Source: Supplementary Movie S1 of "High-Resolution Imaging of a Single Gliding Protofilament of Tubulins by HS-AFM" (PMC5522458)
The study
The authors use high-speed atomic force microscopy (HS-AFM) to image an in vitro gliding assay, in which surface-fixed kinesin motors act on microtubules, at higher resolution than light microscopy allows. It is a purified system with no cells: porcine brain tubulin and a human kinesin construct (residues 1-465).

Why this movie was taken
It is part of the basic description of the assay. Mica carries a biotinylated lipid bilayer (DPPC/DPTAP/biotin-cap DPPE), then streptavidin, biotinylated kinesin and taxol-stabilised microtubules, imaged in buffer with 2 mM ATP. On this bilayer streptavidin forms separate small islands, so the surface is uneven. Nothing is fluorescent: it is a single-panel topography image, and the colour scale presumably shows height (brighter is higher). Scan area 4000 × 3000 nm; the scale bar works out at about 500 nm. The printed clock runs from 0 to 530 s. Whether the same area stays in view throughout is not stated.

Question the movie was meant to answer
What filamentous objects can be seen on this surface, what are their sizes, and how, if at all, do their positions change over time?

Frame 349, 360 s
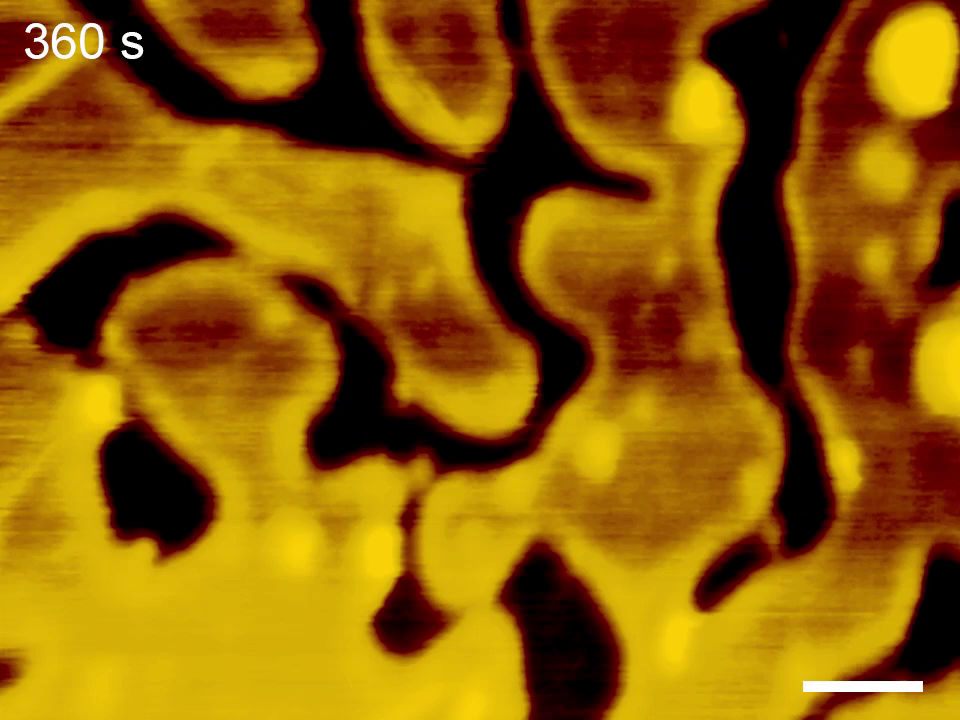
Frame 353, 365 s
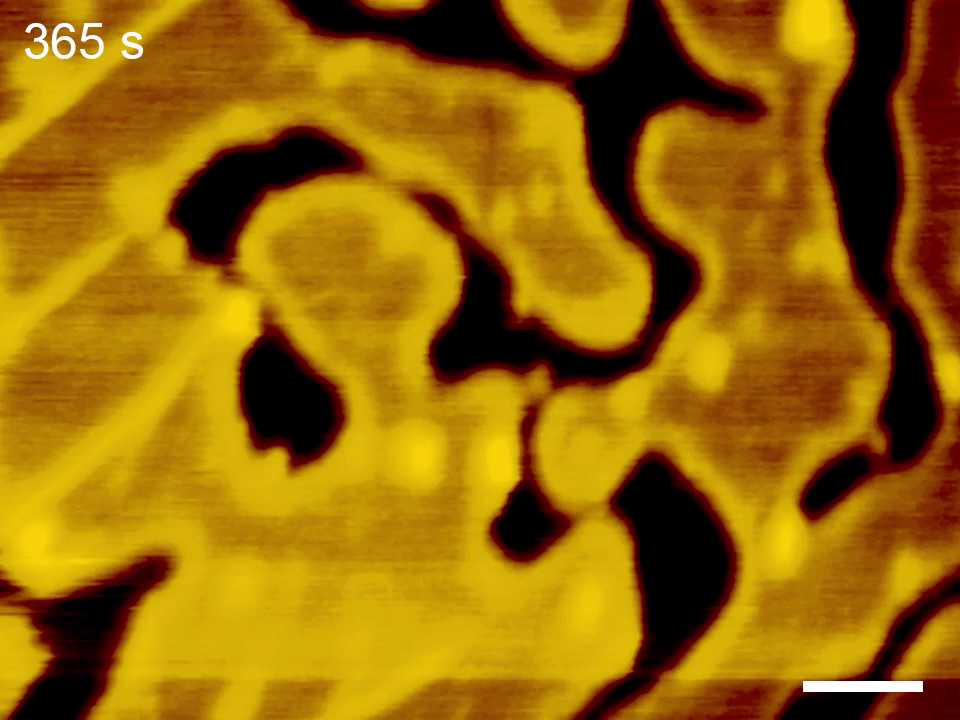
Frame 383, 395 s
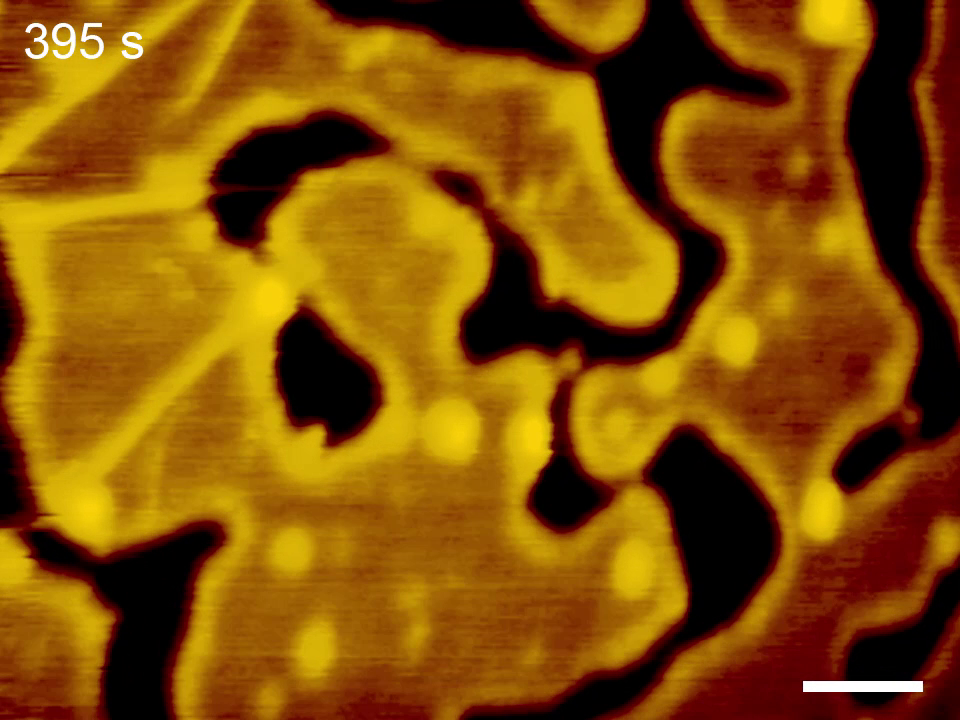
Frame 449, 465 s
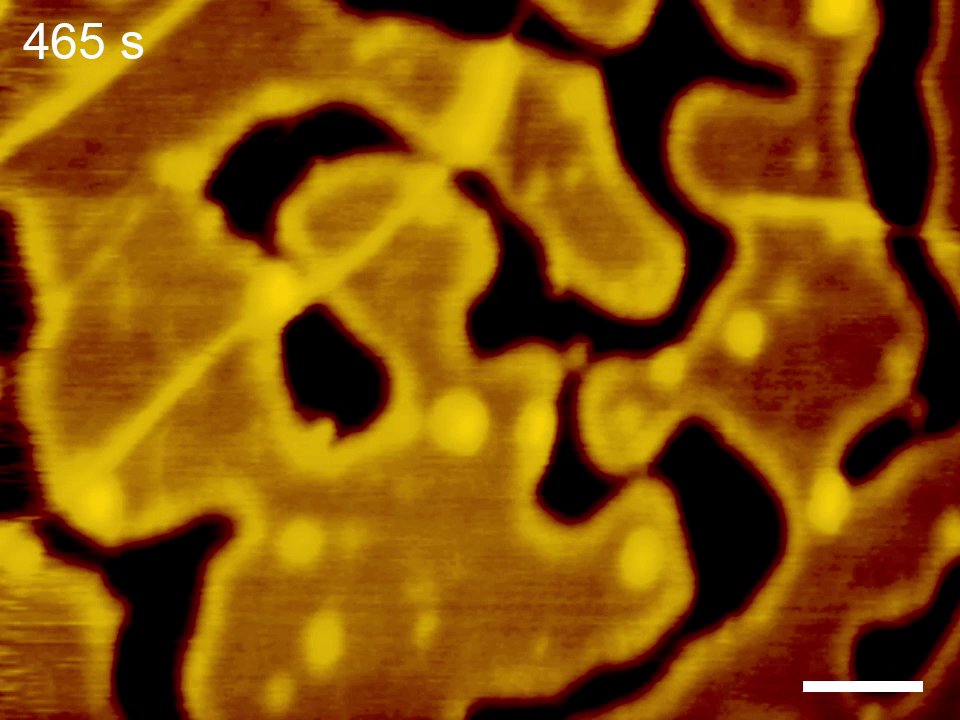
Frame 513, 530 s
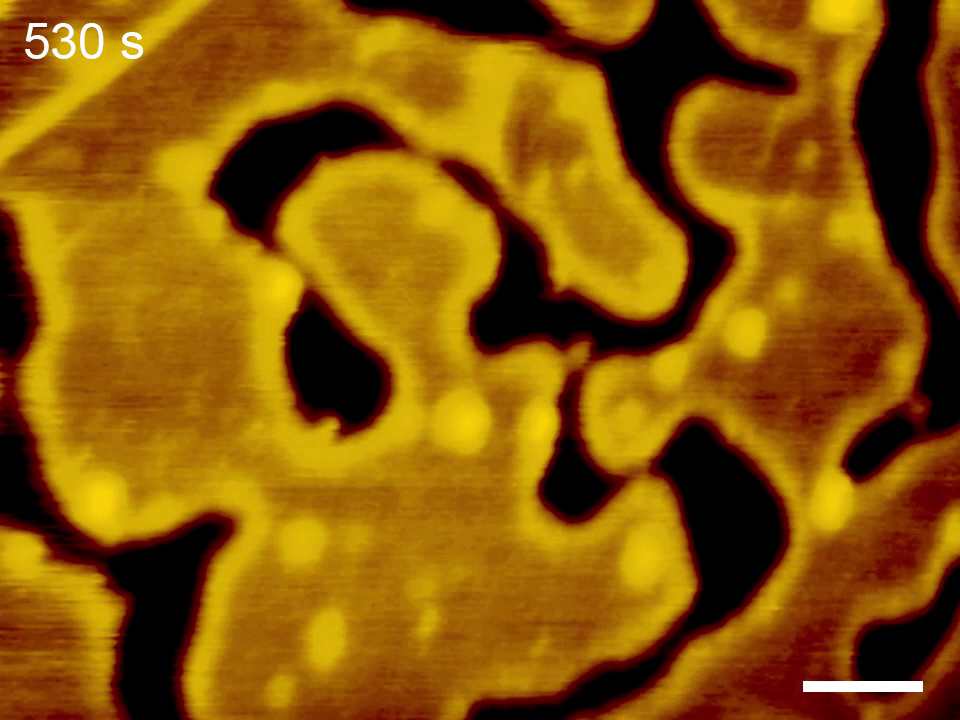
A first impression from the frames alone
The filament path widens abruptly into a broad, tall band beyond a kink. Frames: below the junction the long filament is narrow. Beyond the junction it turns more steeply and continues as a markedly wider, prominent band from about 440 s to at least 515 s, ending at a channel. Tip broadening should widen similar filaments alike, so the step in width on one path needs explaining. Inference: the tube may have opened into a sheet or splayed at the kink, several filaments may have stacked side by side, or a front blocked at the channel may have jammed. Each means something different for how kinesin reshapes tubulin.

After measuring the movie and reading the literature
Wide band is a filament on a mound
The sudden broad band on a gliding microtubule's path (one event) is most simply an ordinary-width filament lying on a flat patch at the height of the island rims, which rose before that filament arrived and was still there in the last scan after it had left.

Limits first. This is one band in one movie. The movie gives height only, so what the raised patch is made of, and why it rose, cannot be tested; only one clear scan follows the filament's departure.

The first reader saw a narrow filament become a broad, tall band beyond a kink and asked whether the microtubule had opened, bundled or jammed. The step is real: 73-118 nm wide at half height below the junction, 227-275 nm beyond it, from frame 442 to 495.

The band has two layers. A crest stands on a shoulder at about the height of the rims that edge every island. Measured above that shoulder the crest is 91-106 nm wide in 5 of 5 scans, like the isolated filament. The shoulder came first: the site was low until frame 413, near rim height at 418, and gained its crest from 432 to 442 as the long filament turned onto it. In the last scan the crest has gone and a flat patch remains. An opened sheet should be lower, not taller.

Nor is the filament blocked. A faint thread crosses the upper channel from 437 to 504 and is gone by 509-514, together with the crest, which fades from the junction end upward as a departing tail would. The reader's refutation test is half met: a mound remains, but it was not there at the start.

Some numbers speak against this reading. The crest gains 42-52 units over the final patch, at or above the top of the 17-50 gained by microtubules crossing rims elsewhere, and its peak is the highest of these crossings; the compressed colour scale limits this comparison, and a second thin layer is not excluded. The patch widened while the filament was on it and shrank as it left. At 418 it was narrow and about as high as one microtubule, so a stalled short filament or tubulin raft is nearly as likely as redistributed rim material. And patches are not general: of 4 paths followed past departure, 1 left a full patch, 1 a partial rise, 2 none.

The paper does not discuss the band; Figure 4a and Movie S4 show the moment but are cropped to its left. The nearest known effect is kinesin gathering under immobile microtubules on a bilayer (PMC6610617). Reshaping of the tubule is not supported. What is left is a single-site lead about the surface.

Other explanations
1. The patch is a stalled short microtubule or a raft of tubulin or protofilaments that arrived at 418 and stayed: about 40%. For: appeared in one scan; at 418 only 108 nm wide above 350 units and 382 high, close to one isolated microtubule; a faint thin line lay nearby at 403-413. Against: at 514 flat-topped at rim level and 170-275 nm wide, merging with both rims.
2. The moving tube opened into a sheet: about 3%. A sheet should be wider and lower; the band is taller. 13 protofilaments of ~5 nm make ~65 nm, and the crest is no wider than the isolated filament.
3. Two or more moving filaments side by side or stacked: about 12%. For: gain at or above the top of the rim range. Against: crest width of one filament; the horizontal filament took the right branch and left by about 442; no second long filament seen entering.
4. Jam at the channel: about 3%. Height is steady from 442 to 499 and a thread crosses.
5. AFM or display artefact: about 5%. The colour scale is compressed near its top (beads reach 455-457, band 436-445), which distorts gain but would not create a band in one place for about 11 scans.
These overlap: rival 1 concerns the patch, rivals 2-4 the moving filament.

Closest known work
Nearest opened: PMC6610617 (passages): kinesin-1 on a fluid bilayer accumulates on immobile microtubules without ATP, saturating in about 1 h, and dissociates rapidly with ATP. Same: surface motors redistribute under filaments. Differs: fluorescence, slow, no raised patch left behind. Left as new: one patch at rim height that outlasts one filament by at least one scan.
PMC5175155 (opened, passages): kinesin splits microtubules into bundles; bundles lower (6.8 nm) than microtubules (12 nm) by AFM. The band is taller, so no match.
PMC6510761 (opened, passages): microtubule height by FLIC; the passages show no surface trail.
PMC5429089 (abstract only): actin and a contractile cortex reorganise lipid domains.
PMC5522458 (source, opened): splitting, not surface patches.

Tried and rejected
Sheet opening and jam: rejected as above. Permanent pre-existing ridge: rejected, the site was low until frame 413. Ending at the channel: rejected, a thread crosses. General footprint under every filament: rejected, 1 of 4 paths full, 1 partial, 2 none. FWHM of band minus empty patch (98-108 nm): discarded, the peak finder chose the band's flank; replaced by crest width above the shoulder. Calibration to nm: not attempted, as the colour map is compressed near its top. First tail kymograph crashed and was replaced.

